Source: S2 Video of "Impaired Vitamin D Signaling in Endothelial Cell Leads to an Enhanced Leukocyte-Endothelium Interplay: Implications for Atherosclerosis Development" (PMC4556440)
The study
The authors ask what basal levels of the vitamin D receptor (VDR) do in endothelial cells, and whether VDR matters for leukocyte-endothelium interactions relevant to atherosclerosis. They use cultured human endothelial cells and, separately, mice.

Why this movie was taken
It is the VDR-knockdown half of a pair; S1 Video shows control cells. A monolayer of EA.hy926 cells (immortalized human vascular endothelial line) stably carrying a lentiviral shRNA against VDR (the caption says "deletion", but the methods describe knockdown) sits in a flow chamber while human peripheral blood mononuclear cells are perfused over it. Single panel, one field of view, inverted microscope with 40x objective and video camera. No fluorescent marker is described; the orange tint is not described as a reporter. Fields were recorded over 5 min in the assay, but the playback rate and real time span of this file are not given. No clock, scale bar, flow direction or shear value is given. Many frames are repeats (about 450 distinct of 1798).

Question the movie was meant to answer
How do leukocytes under flow behave at the surface of an endothelial monolayer with reduced VDR?

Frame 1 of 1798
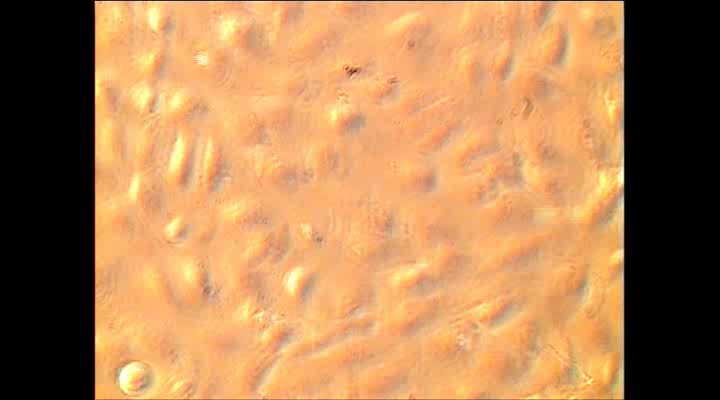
The endothelial monolayer here is the wall of an artificial vessel, and the question is how readily it catches passing blood cells. EA.hy926 cells cover the field as a continuous sheet, flattened at their margins and raised into oval or elongated mounds, probably over nuclei. Relief contrast alone shows them, so neither VDR nor any adhesion molecule can be read from the image.

From other work, resting endothelium displays little to hold leukocytes. When activated through NF-κB, it presents selectins, whose brief bonds let mononuclear cells roll, and VCAM-1 and ICAM-1, whose integrin ligands arrest them. These cells carry shRNA against VDR, so the experiment asks whether losing basal receptor shifts the endothelium toward that adhesive state without an added vitamin D ligand.

The sheet looks intact, with no obvious gaps exposing the substrate. A large, sharply rounded cell near one corner and a few smaller, bright, compact bodies stand above it. They could be leukocytes already bound, or endothelial cells rounding up; staying put or moving under flow will help tell. A few comb-striped patches are probably cells carried fast enough to be split by video interlacing, suggesting perfusion is already running. One frame cannot establish rolling or arrest.

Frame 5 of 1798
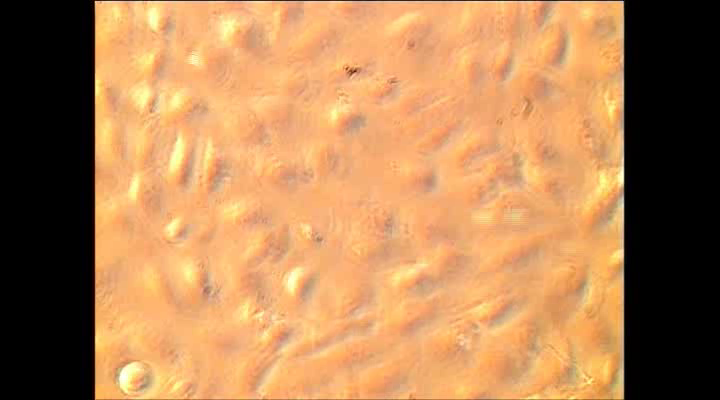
Mononuclear cells are now clearly passing over the VDR-knockdown endothelium, at two very different speeds. One cell, or a close pair, travels about two cell diameters toward the side of the field with the large rounded cell. Its doubled outline is probably one cell caught in both interlaced video fields, since the spacing is about half its step. That speed fits a cell carried freely in the stream. A smaller, brighter cell moves the same way by only about half its diameter, roughly eightfold less.

A cell this slow may be rolling. In other work, selectin bonds that form at its front and break at its rear hold it well below fluid speed. One short step cannot exclude a cell drifting unbound in the slow fluid near the wall.

The large rounded cell and the compact bodies stay put, so they resist this flow, but their identity remains open. The monolayer itself does not visibly change.

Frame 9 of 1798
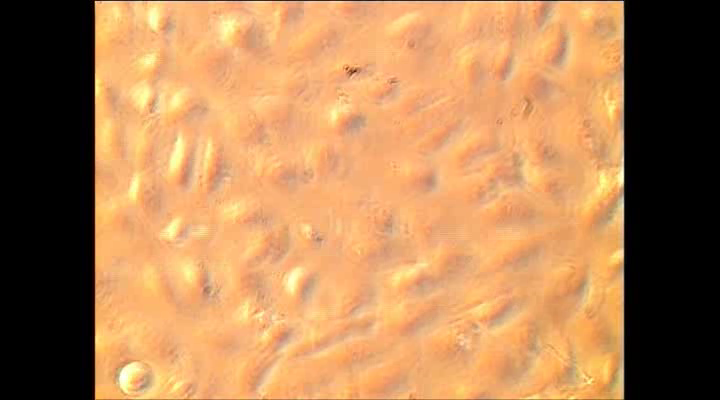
The stream keeps mononuclear cells moving over the VDR-knockdown monolayer, and no new arrest is visible. A passing cell, probably the fast one followed earlier, crosses more than half the field and reaches one of the fixed compact bodies. The small bright cell covers only a few of its own diameters and now probably overlies an endothelial mound. Both take longer steps than before, most likely because the sampled images are unevenly spaced in time.

Their speed ratio stays near seven- or eightfold, so the slow cell shows no clear pause. Steady selectin rolling could produce this, but so could unbound drift close to the wall, and smooth progress leaves the rolling reading unproven. Another cell is fainter, with its two interlaced outlines farther apart, suggesting it travels faster and higher in the stream, out of the endothelium's reach.

The large rounded cell and other compact bodies hold their places, and the sheet is unchanged.

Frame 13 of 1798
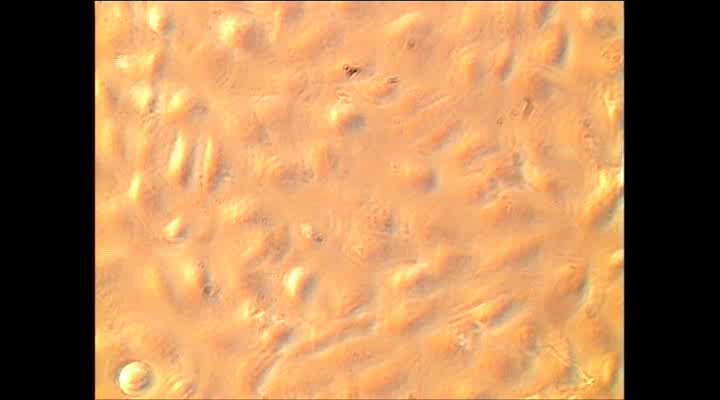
The VDR-knockdown endothelium still lets the passing mononuclear cells go, with no new arrest visible. The fast cell that had reached a compact body is no longer beside it, while the body remains in place. That meeting was therefore a fly-by, perhaps at a different height. In other work, bound leukocytes can catch passing ones through L-selectin and PSGL-1; nothing like that is visible here, and the compact body's identity remains open.

The small bright cell has apparently cleared the endothelial mound it overlay and moved about two diameters downstream. Its comb-like outline shows that it was moving during the video exposure, so the mound did not stop it. Continued progress without a pause fits fast rolling or, equally well, unbound drift near the wall.

Another faint, doubled cell has entered at the upstream edge, so the stream keeps delivering cells. The large rounded cell and the monolayer are unchanged.

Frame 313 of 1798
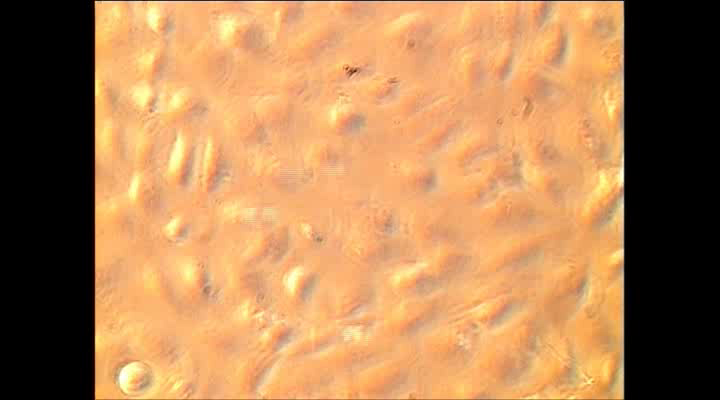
The VDR-knockdown monolayer has gained no arrested mononuclear cells over this longer interval, although the stream keeps delivering them close to its surface. The small bright cell left at the downstream edge still moving, so the endothelium never held it. Others took the same slow route: around 140 and again around 196 to 247, a compact bright cell travelled at about one and a half times its speed, the second crossing the whole field without a stop.

Three passing cells now move in the same direction at speeds of roughly one, two and four. The slowest crosses endothelial mounds near the lower margin, and the fastest is faint with the widest interlace splitting. Such a range is expected in laminar flow, where cells higher above the wall travel faster. In other work, monocytes rolling on E-selectin move jerkily, with pauses (PMC4726309). The even pace of these slow cells therefore favours near-wall drift, without excluding fast, brief bonds.

The large rounded cell and compact bodies remain fixed, supporting stable attachment without identifying them. The sheet stays continuous, with no visible retraction.

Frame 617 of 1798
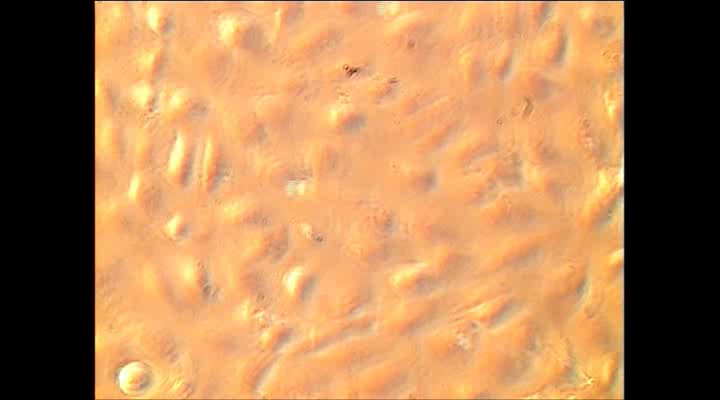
The VDR-knockdown endothelium still has not accumulated mononuclear cells about a third of the way through the file. The slow cell seen crossing the mounds near the lower margin went on out of the field, so it did not arrest.

Around 556 to 598 another slow, bright cell crossed the whole field over the middle of the sheet at less than twice the speed of the first slow cell, its pace nearly constant over mounds and flat margins alike. That evenness fits drift in the slow fluid next to the wall better than selectin rolling, whose bonds usually form and break irregularly.

A faster cell now crosses the middle of the field toward the side with the large rounded cell, passing an endothelial mound without halting. A second, near the upper margin, matches its steps, so both probably ride at similar heights in the stream. A fainter, more widely split cell passes faster and probably higher.

The large rounded cell and compact bodies persist, and the sheet remains continuous. Lasting capture is not evident in this field so far, though very brief tethers could be missed.

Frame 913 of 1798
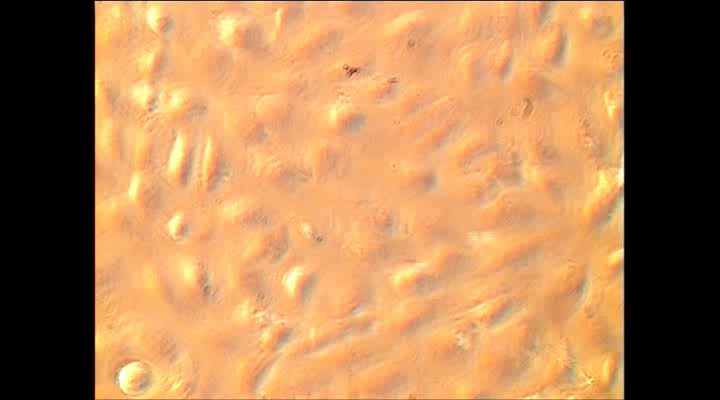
About halfway through the file, the VDR-knockdown endothelium still shows no added, lasting mononuclear-cell attachment, although it has had plenty of visitors. Both cells followed at the last time point left at the downstream edge. More than twenty others crossed since then, with a burst around 680 to 760, and about a third of them moved in the slower, probably near-wall range. None stopped.

Only the moments just before this one are quiet. A single cell then enters from the upstream side and moves by roughly two lengths of its striped image in one short sampled step. Its stretched, faint, interlaced outline fits free transport above the endothelium, much faster than selectin bonds would normally permit.

A shortage of passing cells therefore does not explain the lack of arrest over this interval as a whole, though passing near the wall is not the same as touching it. Resting endothelium, or adhesion molecules too few to catch cells at this speed, would look the same. The large rounded cell and compact bodies remain attached, and the monolayer stays continuous.

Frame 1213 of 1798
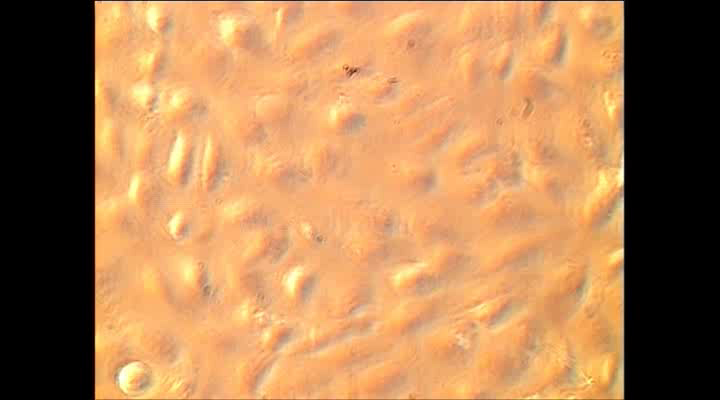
The VDR-knockdown endothelium has still retained no additional mononuclear cells, now two thirds of the way through the file, although cells have kept arriving. Since the last time point more than twenty crossed, in groups around 920 to 1050 and 1130 to 1195. Several were slow, including one around 973 to 1014 and another around 1153 to 1192, each moving at roughly twice the speed of the first slow cell and leaving without a stop. At this moment the field happens to be nearly empty, with only faint striped traces just beforehand.

The large rounded cell has neither moved, flattened nor changed outline, and it is about one and a half times as wide as the passing cells, which leans toward a rounded endothelial cell. Its stillness says little: if each doubled outline is one cell caught in two video fields, the file runs close to real speed and less than a minute has passed, too short for a bound monocyte to be expected to spread or crawl far.

One compact body on the downstream side has slowly lengthened its bright face while its neighbours kept theirs, so that cell is probably changing shape or height. The monolayer remains continuous.

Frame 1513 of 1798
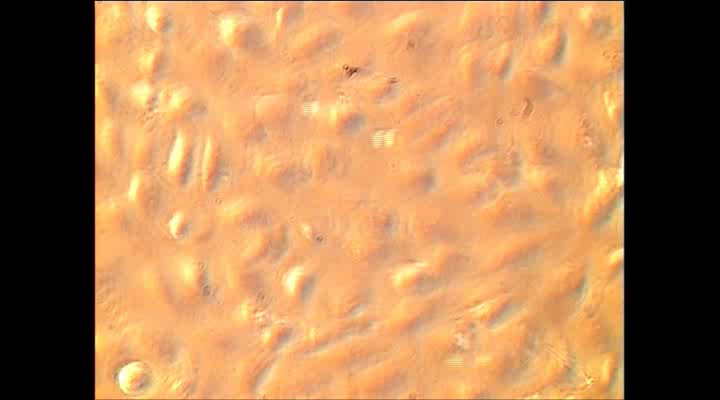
The VDR-knockdown endothelium still adds no lasting attachments while cells keep coming. Around 1302 to 1350 a slow mononuclear cell crossed the whole field near the lower margin at about one and a half times the speed of the first slow cell. It kept an even pace over the sheet, slowed to perhaps two thirds as it skirted the large rounded cell, then moved on. A raised body disturbs the nearby flow, so this need not be adhesion, but a very brief bond could look the same.

Three mononuclear cells now cross the upper half of the field at nearly the same speed, roughly two to three of their own diameters per sampled step, the leading one reaching the downstream edge. The middle one passes an endothelial mound and keeps pace with the cell behind it, so no visible bond slows it. Two fainter, more widely split images, moving more than twice as fast, probably lie higher in the flow.

Slow passage is thus a recurring behaviour here rather than one unusual cell, but it is smooth, and sustained rolling remains undemonstrated. The large rounded cell and the continuous sheet are unchanged.

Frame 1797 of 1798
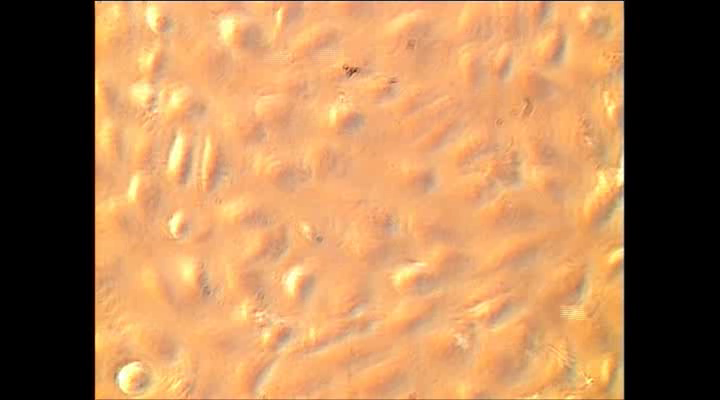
The VDR-knockdown endothelium ends the recording with no lasting attachment gained. The three cells that crossed together have gone, and their path holds no new cell. Around 1526 to 1572 another slow mononuclear cell crossed the upper part of the field at a nearly constant pace, with two more soon after near the margins. Traffic then thinned, and in the last frames one cell has just entered at the upstream edge while a much fainter, widely split trace passes near the upper margin.

During the quiet stretch, from about 1738 to 1795, a faint particle much smaller than a leukocyte drifts across near the lower margin only slightly faster than the first slow cell. It is probably a platelet or debris carried beside the wall. If so, the fluid there is slow enough to explain the slow cells without adhesion.

The large rounded cell, compact bodies and continuous sheet persist from start to end, although one compact body has changed shape. They are firmly held, but none can be counted as a capture during the movie. If VDR loss makes this endothelium more adhesive, this field does not show it as accumulating arrest; any effect would have to lie in near-wall slowing.

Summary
VDR-knockdown endothelium forms the wall of a flow channel. In other work, endothelial selectins slow passing leukocytes, and VCAM-1 and ICAM-1 then arrest them through integrins. Here the sheet stays continuous from frame 1 to the end and gains no lasting attachment. About 130 crossings can be followed, all in one direction and spread over a wide speed range, as expected in laminar flow. Around a third are slow. The slowest cell (1–16) moves at about a seventh of the speed of a freely carried one and leaves still moving; others, at one and a half to two times its speed, recur throughout (196–247, 556–598, 973–1014, 1302–1350, 1526–1572). Their pace is mostly even and none stops. The field is nearly empty around 1213 and traffic thins after about 1650, but it is otherwise steady. The large rounded cell and compact bodies were present from the start. The doubled outlines suggest near-real-time playback, so the file probably spans about one minute.

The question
The movie answers this partly. Mononuclear cells pass over VDR-reduced endothelium without arresting, many of them slowly and close to the wall. In the control movie, which has a similar time scale by the same test, cells do not visibly arrest either, and far fewer are seen: about 36 crossings, one in the slow range against 46 of 131 here, and none near the slowest speeds. That difference is in the direction expected if reduced VDR makes endothelium stickier; in other work, retinal endothelial cells lacking VDR express more ICAM-1 and VCAM-1 and have more active NF-κB (PMC9856450). But the knockdown field also receives several times more visible cells, and more of them settled near the wall would give the same slow group. The smooth motion fits drift at least as well as rolling, which in monocytes on E-selectin is jerky with pauses (PMC4726309). One field each, with unknown shear and supply, cannot decide it.

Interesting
1. The slow cells recur in the knockdown field and are nearly absent from the control. They could be fast selectin rolling or near-wall drift. A tiny faint particle (1738–1795), probably a platelet or debris, drifts at almost the same speed as the slowest cell, which favours drift. Beads added as near-wall tracers, with and without E-selectin-blocking antibody, would separate them.

2. A slow cell loses perhaps a third of its speed as it skirts the large rounded cell (1342–1348), then moves on. Disturbed flow around a raised body is the simpler guess; a brief bond is possible. The large cell is about one and a half times as wide as passing leukocytes, so it is more probably endothelial. CD45 and VE-cadherin staining, with a DNA dye to check for mitosis, would help.

3. One compact body near the downstream edge gradually lengthens its bright face by about a third between roughly 360 and 1300, while neighbouring bodies hardly change. Focus drift should have affected them all, so a change in that cell's shape or height is likelier. Whether it is a leukocyte or a contracting endothelial cell is unknown.

